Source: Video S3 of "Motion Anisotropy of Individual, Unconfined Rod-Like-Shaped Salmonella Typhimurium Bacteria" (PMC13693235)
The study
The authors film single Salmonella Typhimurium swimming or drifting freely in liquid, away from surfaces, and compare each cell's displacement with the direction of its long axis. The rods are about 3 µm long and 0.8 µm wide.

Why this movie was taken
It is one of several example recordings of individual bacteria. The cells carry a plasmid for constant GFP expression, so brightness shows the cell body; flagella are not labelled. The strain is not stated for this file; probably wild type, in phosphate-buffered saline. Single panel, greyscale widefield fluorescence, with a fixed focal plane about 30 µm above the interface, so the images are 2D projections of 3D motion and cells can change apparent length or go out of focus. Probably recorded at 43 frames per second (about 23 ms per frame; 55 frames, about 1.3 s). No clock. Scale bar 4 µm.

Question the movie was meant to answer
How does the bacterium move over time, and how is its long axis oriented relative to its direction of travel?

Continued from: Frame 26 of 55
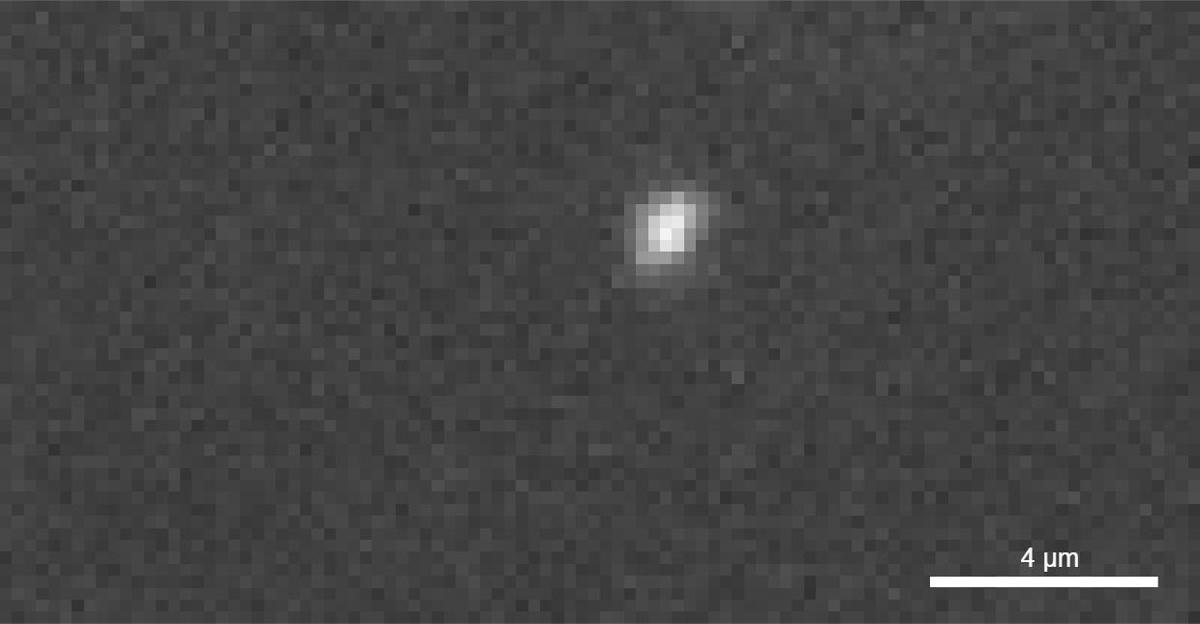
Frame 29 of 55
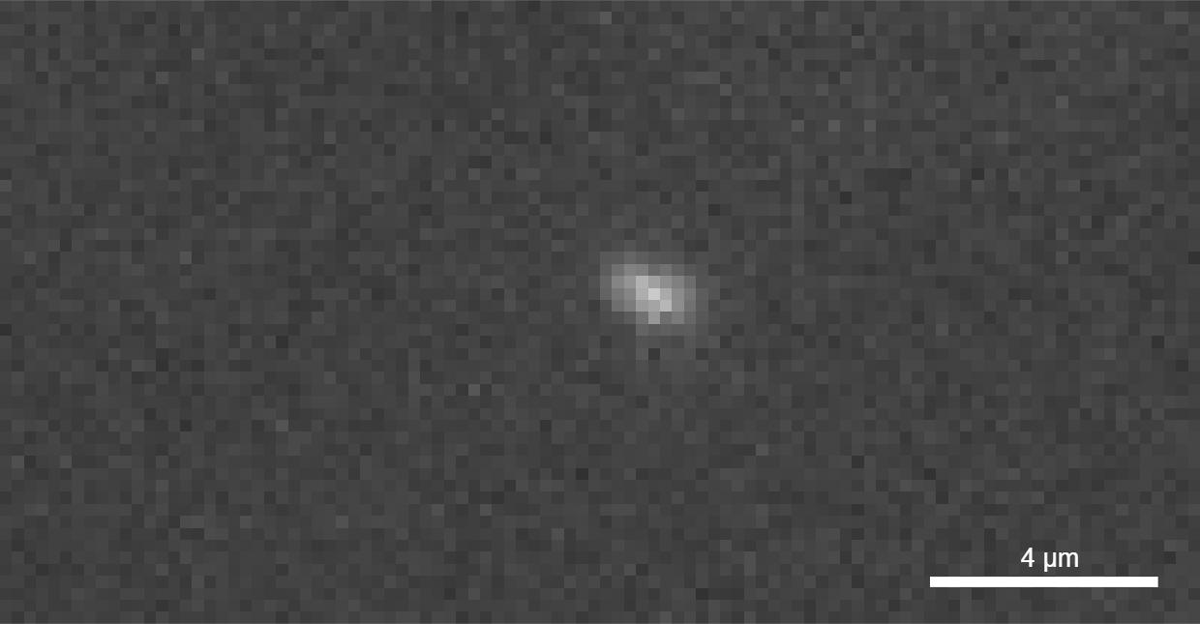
The bacterium has resumed sideways travel, so its flagella are probably driving it along a tilted course again. Over about 70 ms it covers a net 1.2 µm, roughly 16 µm/s and well beyond the few tenths expected from thermal motion. Progress is uneven, with steps of about 0.6 µm flanking one of only 0.2 µm, so the earlier 50 µm/s was not sustained. The ground gained in that jump is not lost again, however, so most of it was probably real travel, and the cell broadly keeps its new course.

During the pause in advance, the rod's GFP image contracts from about 1.8 µm long to a bright, nearly round spot, suggesting it points steeply in depth. It then lengthens and dims as focus worsens, its axis about 50° away from before. This resembles a body precessing around off-axis thrust, although another brief bundle disturbance cannot be excluded. The axis goes from 10–25° off the first step to roughly 70–80° off the last, so alignment with travel remains short-lived in projection.

The third cell's edge haze spreads and fades, so it is probably moving farther out of focus.

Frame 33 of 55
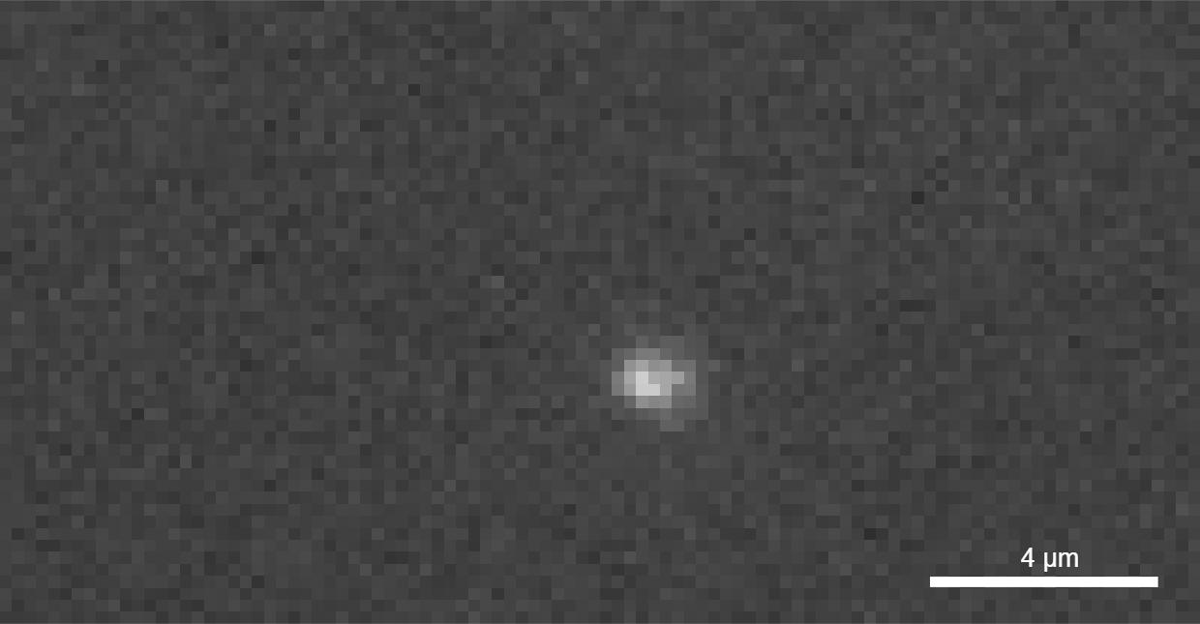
The bacterium keeps swimming near the focal plane while its body reels around its course, probably with the flagellar bundle pushing along an axis that the rod itself does not share. It nets about 1.5 µm in 93 ms, roughly 16 µm/s, several times the thermal expectation. Progress is again uneven: it barely advances over the first two steps, then covers about 0.65 and 0.8 µm.

During the slow phase the rod's GFP image contracts to a bright, nearly end-on spot, then spreads into a dim blur and sharpens again within 23 ms. The quick return of focus points to repeated changes in depth or tilt, as on a helical path, rather than steady escape from the plane.

The axis starts about 65° off the net course, comes nearly into line with it, then swings 80–90° to lie almost broadside, while travel continues. The near-return to its starting orientation would fit a wobble near 10 turns per second, but one coarsely sampled cycle cannot establish that, and a brief bundle disturbance during the slow phase remains possible.

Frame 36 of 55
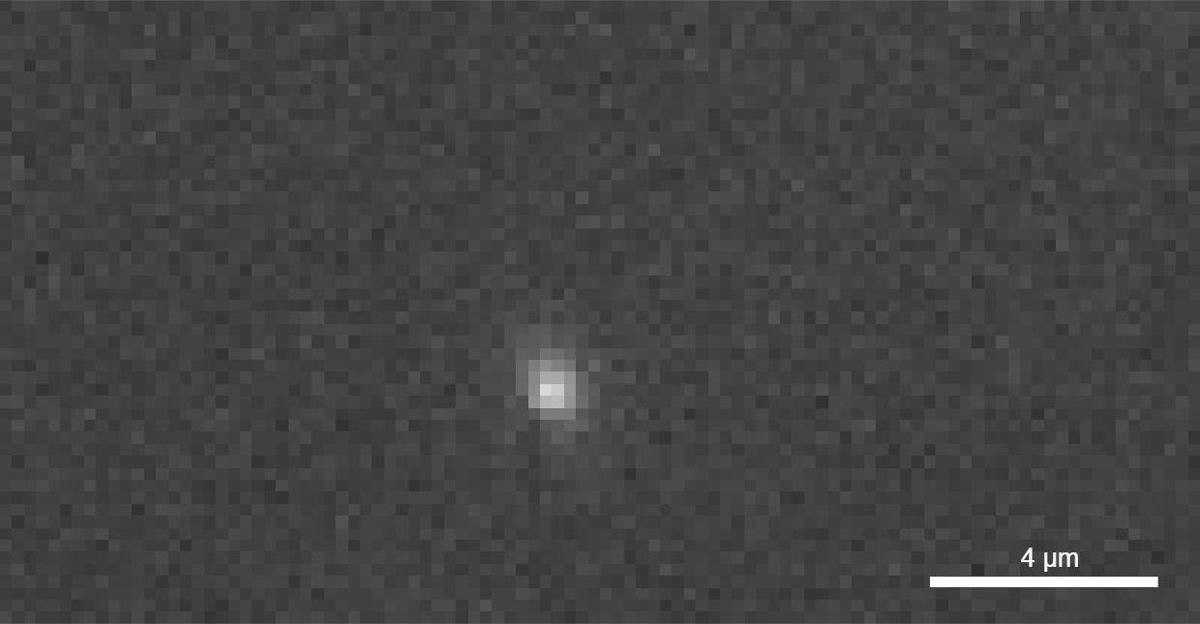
The bacterium is swimming strongly, and its zigzag path looks like a projected helix: the flagellar bundle probably pushes off-axis, so the body both wobbles and circles as it advances. It nets about 1.8 µm in 70 ms, roughly 26 µm/s and faster than the recent 16. It first swerves about 0.8 µm across this net course, returns by nearly as much, then moves about 1 µm almost straight along it. With no slow phase, a tumble is unlikely here, though uneven focus along the tilted rod may exaggerate the swerves.

The rod's axis starts close to the net course, swings 80–90° to lie across it, then turns back about 50°. It ends as a compact, nearly round GFP signal, probably pointing steeply in depth. Out and back in 46 ms hints at a cycle near 20 per second, faster than my earlier 10, but sampling is too coarse to choose. The net course has turned strongly since the last interval, so the bundle may have reoriented.

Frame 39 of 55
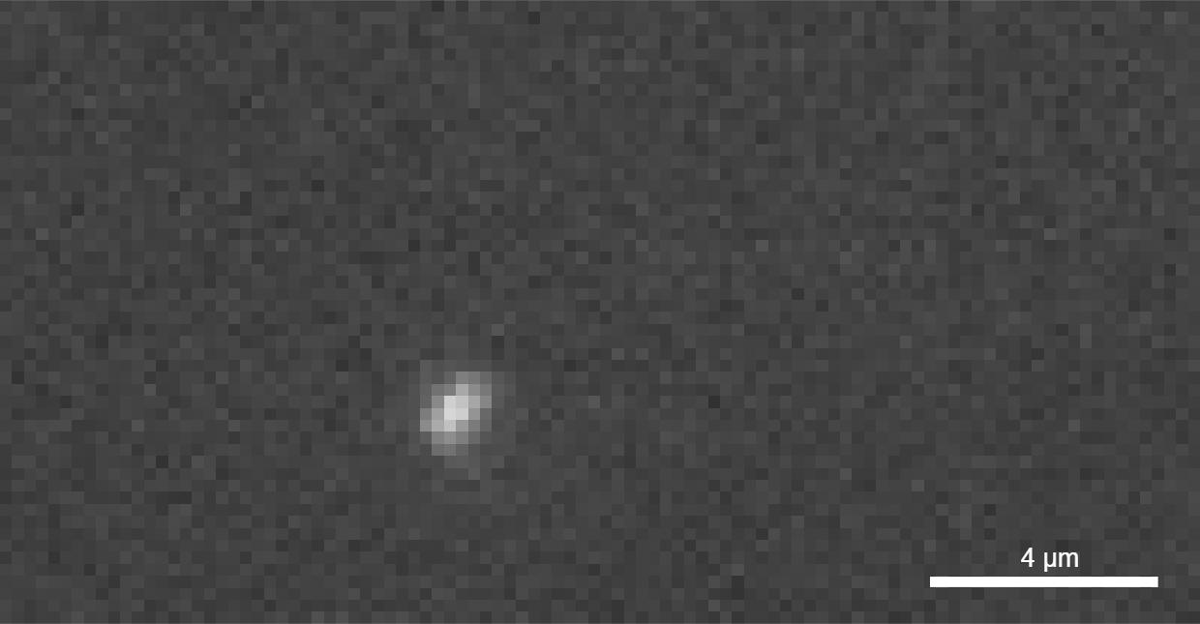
The bacterium keeps swimming on a swerving course, with its flagella probably driving it forward while they also carry the body in and out of the focal plane. It nets about 1.7 µm in 70 ms, roughly 24 µm/s and close to the previous interval. It first shifts only about 0.3 µm as its near-end-on GFP spot becomes a wide, dim blur, then covers about 0.9 and 1 µm in directions some 70–75° apart.

The body regains focus during those steps, so it probably moved or retilted in depth rather than losing thrust. A similar spot-to-blur-to-focus sequence occurred about 0.14 s ago. Its recurrence supports helical swimming and weakens the case for a bundle disturbance then, though two occurrences cannot establish a period.

The axis is unreadable in the blur, then lies near the net course before turning 50–60°. It ends only about 10° off the last step but 40–45° off the net course, with a 1.5 µm image that still implies tilt.

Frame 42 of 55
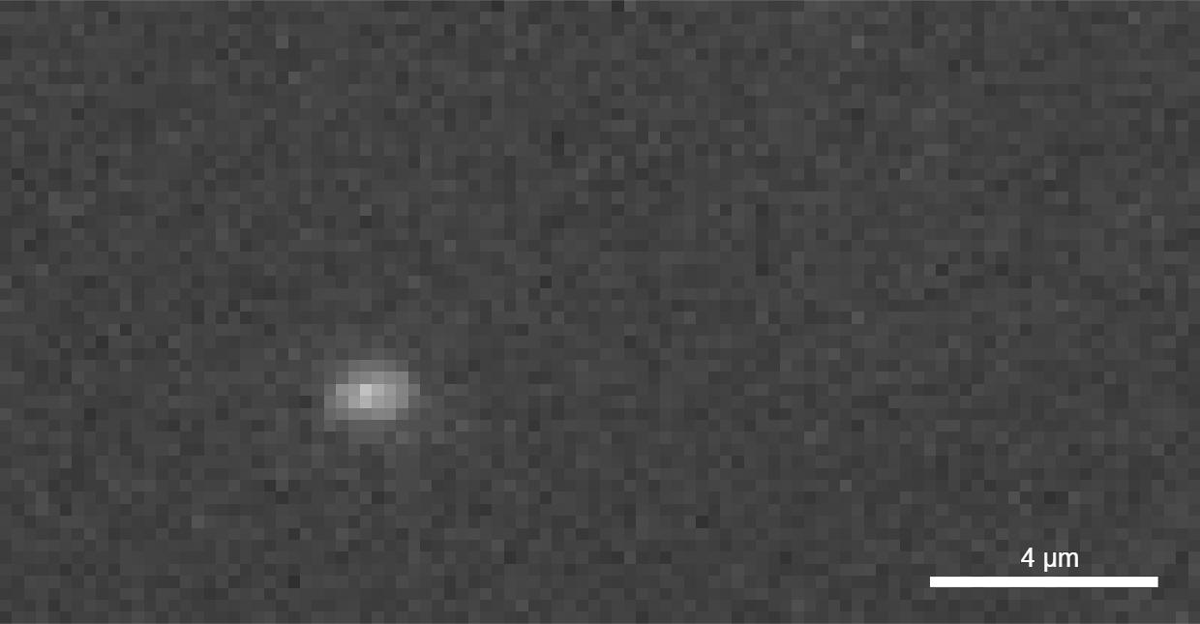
The bacterium is still swimming, and its body is probably reeling around off-axis flagellar thrust. It nets about 1.5 µm in 70 ms, roughly 21 µm/s and far beyond thermal drift. The gain is uneven again: steps of about 0.35 and 0.5 µm double back on each other, then the cell covers about 1.1 µm.

During the short steps the rod contracts to a bright, round, nearly end-on spot, then 23 ms later shows a dim image about 2.2 µm long, among its longest yet. It has therefore probably swung tens of degrees toward the focal plane, which thermal rotation could not do so fast. This end-on view follows the last by about 90 ms, but earlier ones came about 45 and 140 ms apart, too irregular to set a wobble rate at this sampling.

The axis starts about 65° off the net course, is still about 35° off when longest, then turns another 45–50° to lie within 20° of it during the fast step. This close alignment may again be brief.

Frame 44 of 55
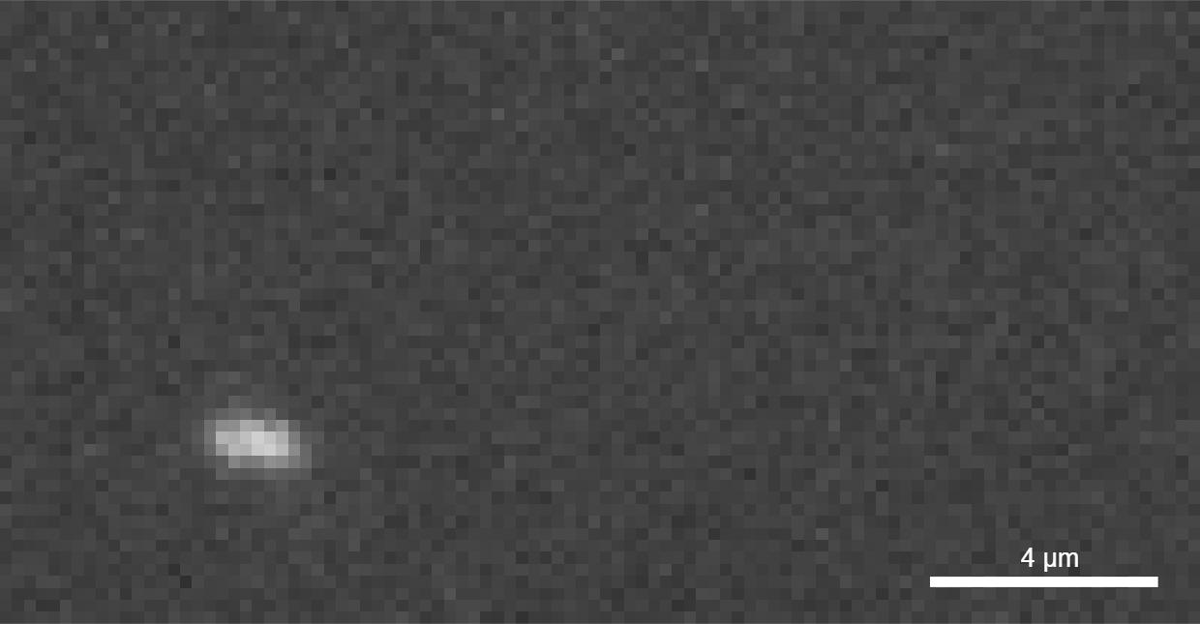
The bacterium is swimming fast on a nearly straight course, probably because its flagellar thrust now points mostly within the focal plane. It covers about 2.1 µm in 46 ms, roughly 46 µm/s, in steps of about 1.2 and 0.9 µm whose directions differ by only 10–15°. With the preceding fast step, that makes three in a row without a pause. If the motors push steadily, much of the motion in the slower intervals was probably hidden in depth, though a change in thrust or some drift could also contribute. The rod's sharp GFP outline makes refocusing a weaker explanation for this speed, so the earlier 50 µm/s estimates may have been less inflated than I suggested.

The axis turns 20–25° into line with the first step, then swings back 40–45°, ending about 30° off its path. That is smaller than many earlier swings but still beyond thermal rotation, so the body probably still wobbles as it runs. Its 1.8 µm image leaves some tilt likely.

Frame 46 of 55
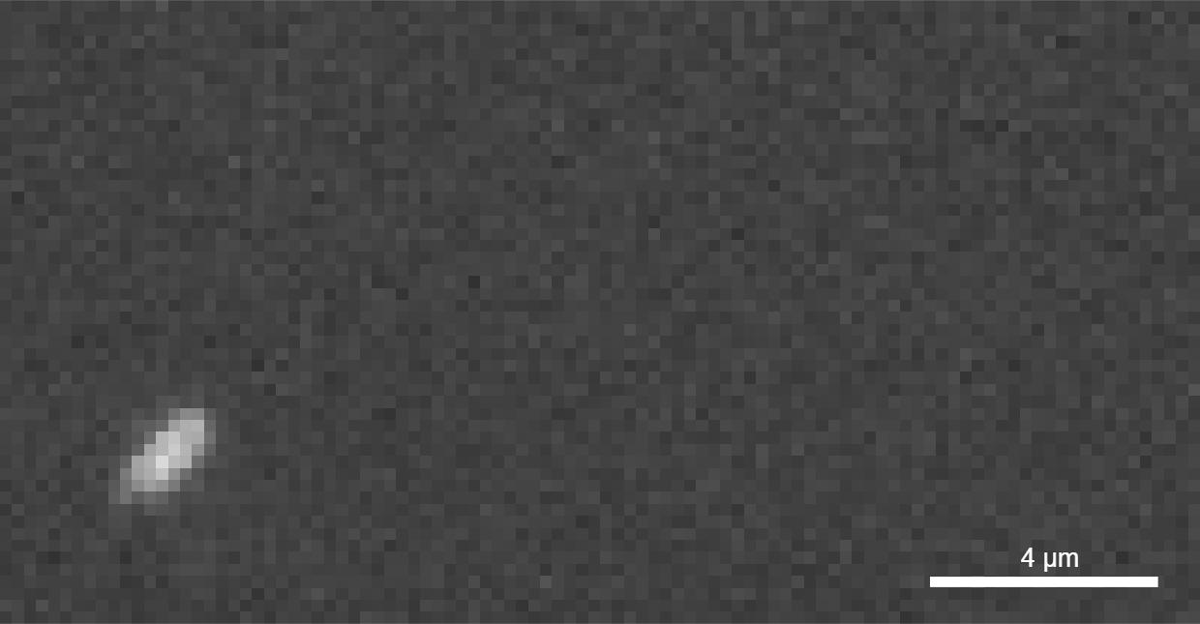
The bacterium is still swimming strongly, but its body has tipped steeply and swung back toward the focal plane, probably as it precesses around off-axis flagellar thrust. It first shifts only about 0.4 µm while its GFP image shrinks to a bright, nearly round core, then advances about 1.1 µm as a sharp rod about 2 µm long. The net speed is roughly 33 µm/s, so the near-straight fast run was interrupted for only one step. Thermal rotation could not tip the rod this far in 23 ms.

This compact, steep view follows the last by about 115 ms and, like most earlier ones, coincides with a slow step. Thrust or travel turned briefly into depth would explain that pairing. Recurrence favours repeated helical motion over a tumble, but the spacings so far, about 45 to 140 ms, give no steady rate, and faster wobble could be hidden between frames.

The axis starts near the net course, appears nearly across it in the short image, where orientation is uncertain, and ends about 40–45° off the fast step. Fast travel therefore does not require the visible body to point along the path.

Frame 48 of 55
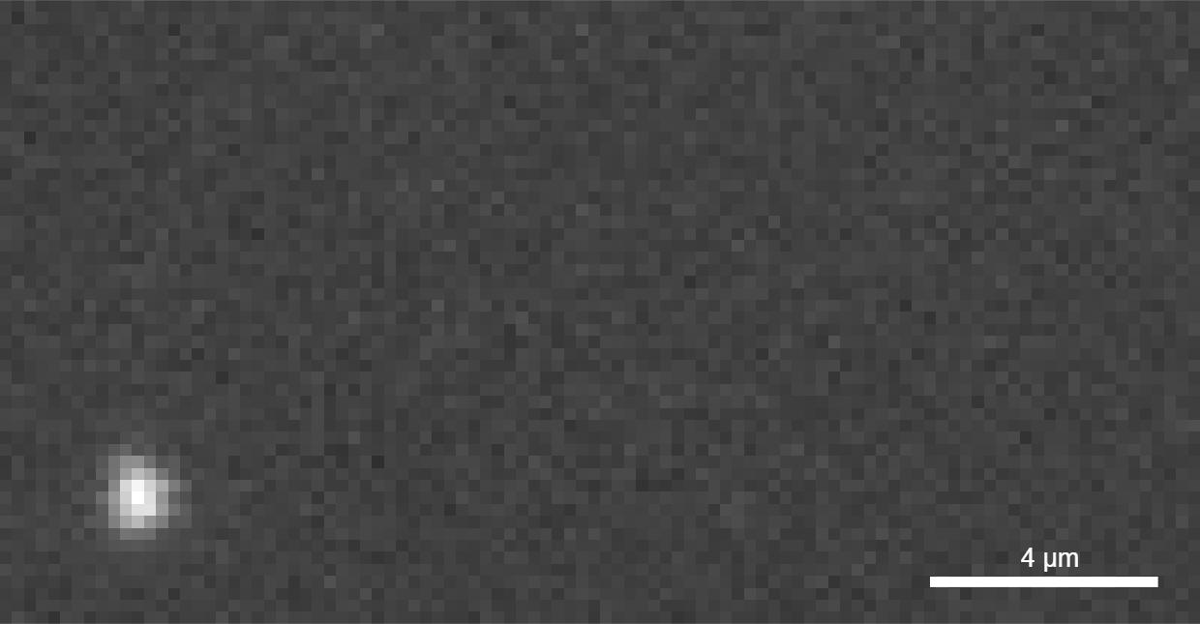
The bacterium is still swimming, and its rod has tipped progressively from near the focal plane to nearly end-on, probably as the body precesses around off-axis flagellar thrust. The GFP image shortens from about 2.0 to 1.6 and then 1.4 µm while its centre brightens, as expected when more of the fluorescent cytoplasm stacks along the line of sight. The cell nets about 0.9 µm in 46 ms, roughly 19 µm/s, in steps of about 0.85 and 0.5 µm whose directions differ by about 100°. Such a sharp bend could be a helical path seen in projection; a brief bundle disturbance would look similar.

The axis turns 25–30° to line up with the first step, then becomes too foreshortened to read well.

This steep view comes about 70 ms after the last and again accompanies a slow step. It adds another spacing to an already irregular series, so the body clearly keeps tipping but its wobble rate stays unresolved.

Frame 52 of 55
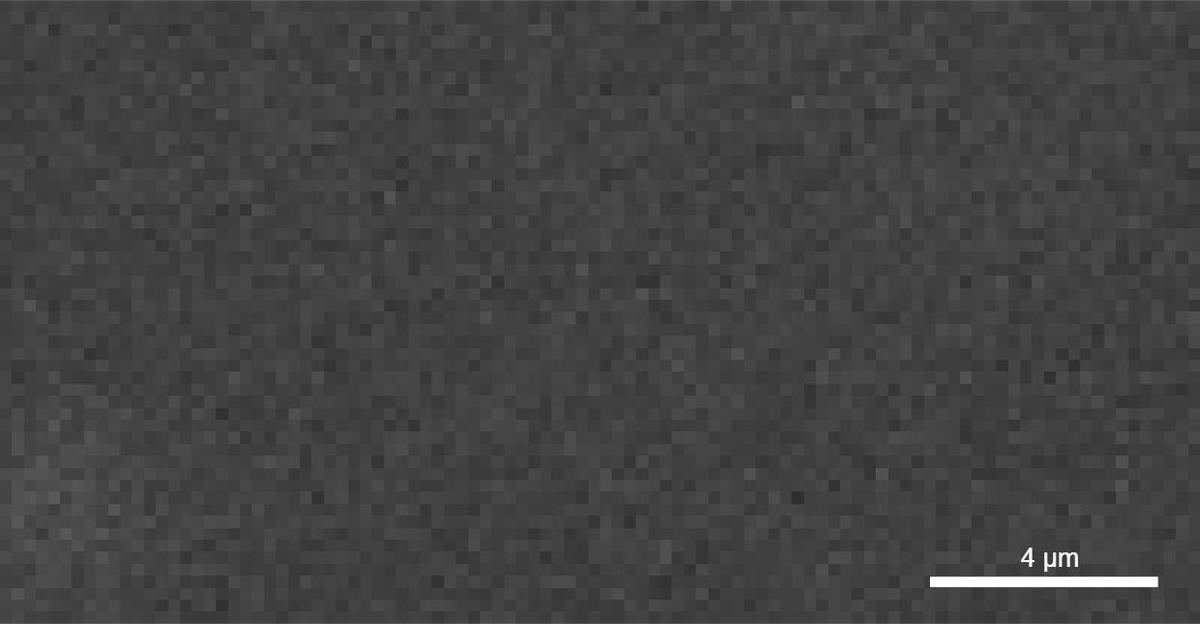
The bacterium is leaving the focal plane, probably because its flagella are now driving it mainly in depth. Over about 93 ms its GFP signal fades and widens at every step, from a bright near-end-on spot to a haze barely above background. Loss of fluorescence would not spread the light this way. Earlier strong blurs sharpened again within about 23–46 ms, and the one longer soft spell, during the pause in sideways travel, never became this wide. This blur keeps growing, so a sustained departure fits better than another brief excursion on a helical path.

In projection the body first makes three short steps of roughly 0.2–0.4 µm, little more than thermal jostling. The last haze lies perhaps 0.8 µm nearer the field edge, but its centre is too diffuse to trust.

The rod lengthens to about 1.7 µm in the first step, so it tips partly out of its steep pose, then keeps nearly the same diagonal while blurring. That axis lies perhaps 60–70° off the small, uncertain second step. A bundle disturbance that redirected the cell into depth remains possible.

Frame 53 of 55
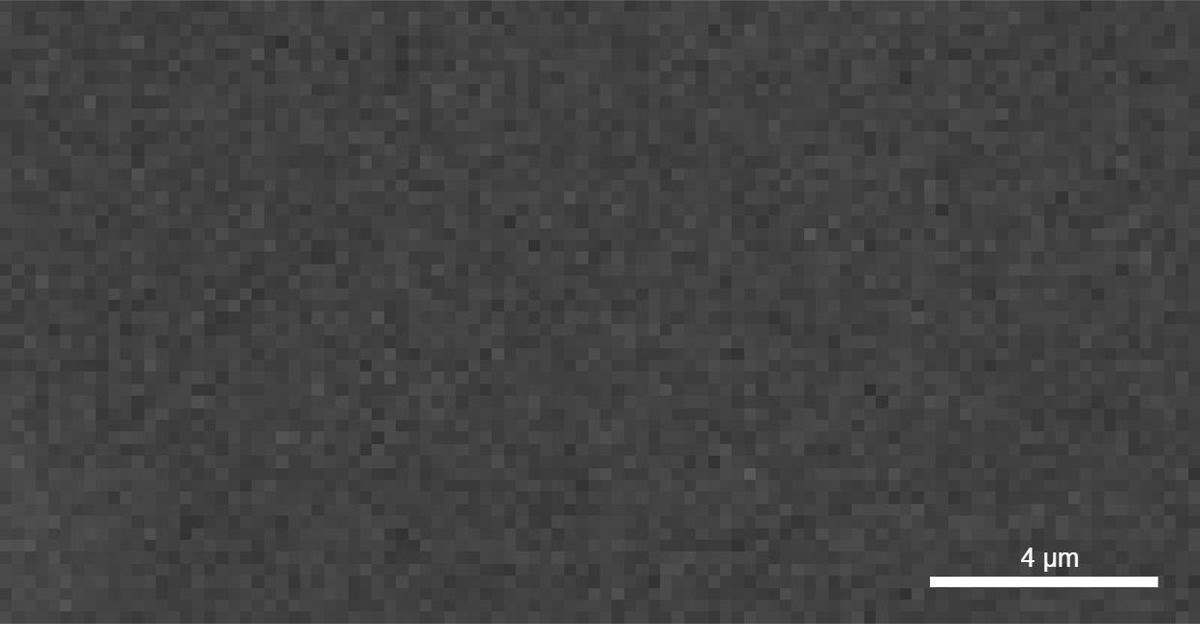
The bacterium has probably swum still farther from the focal plane, or partly past the field edge, so its motion can no longer be followed. In 23 ms its GFP haze weakens to a trace along the edge, barely above the background noise, with no rod outline or measurable centre. The fading now spans about 115 ms without the quick return of focus that ended the earlier blurs. This favours sustained travel in depth over one more turn of a helical path, though sideways exit could account for part of this last loss.

Flagellar thrust remains the likely cause, but this step gives no speed, heading or axis angle to test it. It also cannot show whether the bundle was disturbed before the cell left or simply kept pushing along a course tilted into depth.

